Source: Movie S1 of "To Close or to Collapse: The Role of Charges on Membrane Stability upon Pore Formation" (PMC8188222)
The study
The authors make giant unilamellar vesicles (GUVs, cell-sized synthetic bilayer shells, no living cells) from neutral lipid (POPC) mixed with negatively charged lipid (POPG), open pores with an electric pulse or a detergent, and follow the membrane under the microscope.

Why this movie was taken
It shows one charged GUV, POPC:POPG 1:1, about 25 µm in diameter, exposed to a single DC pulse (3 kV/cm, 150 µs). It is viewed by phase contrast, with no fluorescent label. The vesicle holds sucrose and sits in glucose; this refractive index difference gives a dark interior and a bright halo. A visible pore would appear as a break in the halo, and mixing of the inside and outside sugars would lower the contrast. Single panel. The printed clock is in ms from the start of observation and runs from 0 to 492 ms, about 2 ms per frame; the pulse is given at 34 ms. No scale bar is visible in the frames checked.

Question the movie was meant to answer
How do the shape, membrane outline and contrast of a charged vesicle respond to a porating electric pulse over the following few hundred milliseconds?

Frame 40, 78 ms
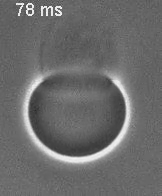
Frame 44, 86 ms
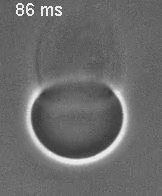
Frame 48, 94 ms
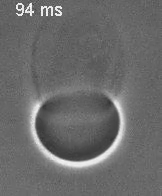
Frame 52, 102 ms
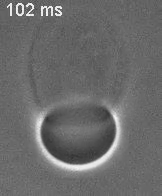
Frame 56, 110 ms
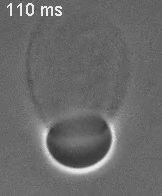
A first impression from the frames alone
The burst leaves a vesicle-scale shell of shed lipid instead of a collected rim or dispersed fragments. Seen: a thin line stays attached to the retreating rim from about 78 ms, gains a partner on the other side, and the two outline a space as wide as the original vesicle (about 25 µm) and longer than it. The line stays 1-2 µm thick to 492 ms. Established: free sucrose would spread many micrometres in this time. Inference: the rim deposits lipid along its path rather than sweeping it up, so the membrane is converted in place from smooth bilayer to a slack, porous layer, probably tubules as in the labelled companion vesicle. The organised, long-lived shell shape is the unusual part.

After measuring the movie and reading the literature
Bursting charged vesicle leaves a bag-shaped remnant
In this one film, the retreating edge of a bursting artificial membrane bubble leaves behind a thin bag-shaped outline about as wide as the bubble, and one of four companion films shows with a label that such an outline contains lipid.

What was not tested comes first. This vesicle carries no label, so lipid in its wall, tubules, porosity and continuity are all inferred. No file here can settle them.

A pulse opens a pore at the top of a charged vesicle and the pore keeps growing. As the rim retreats, a thin dark line trails from each side, and when the last smooth membrane disappears at about 146 ms the lines outline a bag. The outline is real in this one vesicle: the trace is 7-10 grey levels deep, against 0.4 on noise. It is 24-26 µm wide, like the parent, and its left wall keeps its profile to about 480 ms, which free sucrose could not do. The top is too faint to call closed.

Lipid shed by the rim is the likeliest content. One of four companion movies supports this directly: in the confocal burst, a labelled line trails from the rim and an open arc of lipid lasts to 0.95 s. Enclosed dye is lost within about a quarter of a second, but through an open mouth, so the wall need not be porous. A second companion shows tubules streaming from the rim. The two detergent bursts show no resolved shell.

The first reader's 'converted in place' fails here: the walls end several micrometres outside the original outline. Nor is outward motion a rule, because in the confocal burst the arc lies inside the old outline. 'Long-lived' means up to about a second; other vesicles are a clump at 0.52 s or a tangle at 5.3 s.

The bag also widens from 23.2 to 25.7 µm after the smooth membrane has gone, with a time constant of 80 ± 14 ms. Interior contrast fades at the same rate, so an apparent shift is possible. The kept wall profile and the rising top arc argue for real motion; interior patches do not follow it, and the confocal burst shows no widening. I therefore treat it as one unexplained case.

The source paper already states that bursting turns membrane into tubes from the rim, and Fig S1B pictures the lipid outline without comment; Fig S3 shows the tubes themselves. The nearest other paper opened, on oxidised vesicles, reports the same rim shedding without accumulation. Only the geometry and late motion of this remnant appear unmeasured. Fast labelled imaging of several vesicles would decide whether they are general.

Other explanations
1) Sugar-only boundary: for, phase contrast can show a sucrose front; against, profile width is kept for ~340 ms while established diffusion would spread sucrose about 20 µm, and the S3 outline is labelled lipid. About 4%. 2) Intact but leaky bilayer bag: for, smooth early wall and vesicle-like width; against, the haloed membrane is seen consumed at the rim and S2 shows tubules. Not excluded without a label, about 10%. 3) Lipid collected at the rim: for, a bright blob at the last pole in S3; against, a wall is left along the path, and the paper reports no dye accumulation at the rim. About 4%. 4) Drift or display artefact: zero shift and null trace 25 times shallower. About 2%. For the late widening only: (a) apparent shift as sugar contrast fades - for, identical time constants, and interior texture patches move by 0-3 px with no consistent outward pattern; against, residual interior change is ~1.4 grey levels beside a 7-10 level wall, the wall profile is kept, and the top arc also moves up 5 px; the interior pattern may be fixed optical texture. (b) Real loosening or charge repulsion of the lipid layer. (c) Osmotic inflow from unequal sugar exchange. These were not separated.

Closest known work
PMC8188222 (source, opened): same experiment, same rim tubulation, lipid outline pictured in Fig S1B; what is left is only the size, wall motion and late widening of the remnant. PMC11481189 (opened, selected passages): nearest other paper; oxidised GUVs explode in a 'no-curling' mode with tubules sprouting from the retracting rim and no lipid accumulation, then merge into one cluster; same shedding, different trigger and lipid, no shell in the passages read. PMC10919074 (opened, selected passages): POPC:POPG bursting fraction with charge asymmetry; no remnant shape in the passages read. Riske, Knorr and Dimova 2009 (Soft Matter), cited there as the first report of this bursting, was not available and not opened. PMC7393738 could not be opened.

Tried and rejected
The claim that internal features move with the widening bag, made in my first version, is withdrawn: patch tracking found net moves of 0-3 px without a consistent outward pattern for the bright spot and three inner patches; only the top arc (5 px up) and the bottom blob (4 px up) moved. Background control patches in that test wandered up to 5 px at low correlation, so it is weak for faint features. General outward displacement rejected: S3 goes the other way. First tracer null was invalid because the displaced shell was in it, replaced in a check. An outer tubule brush in S3 was not found. Shell volume (7,700 to 9,600 µm3 below y=55) assumes axial symmetry and omits the top, so it is not used. S2 late-motion tracking failed at later epochs (correlations down to about 0) and is not used for displacement.

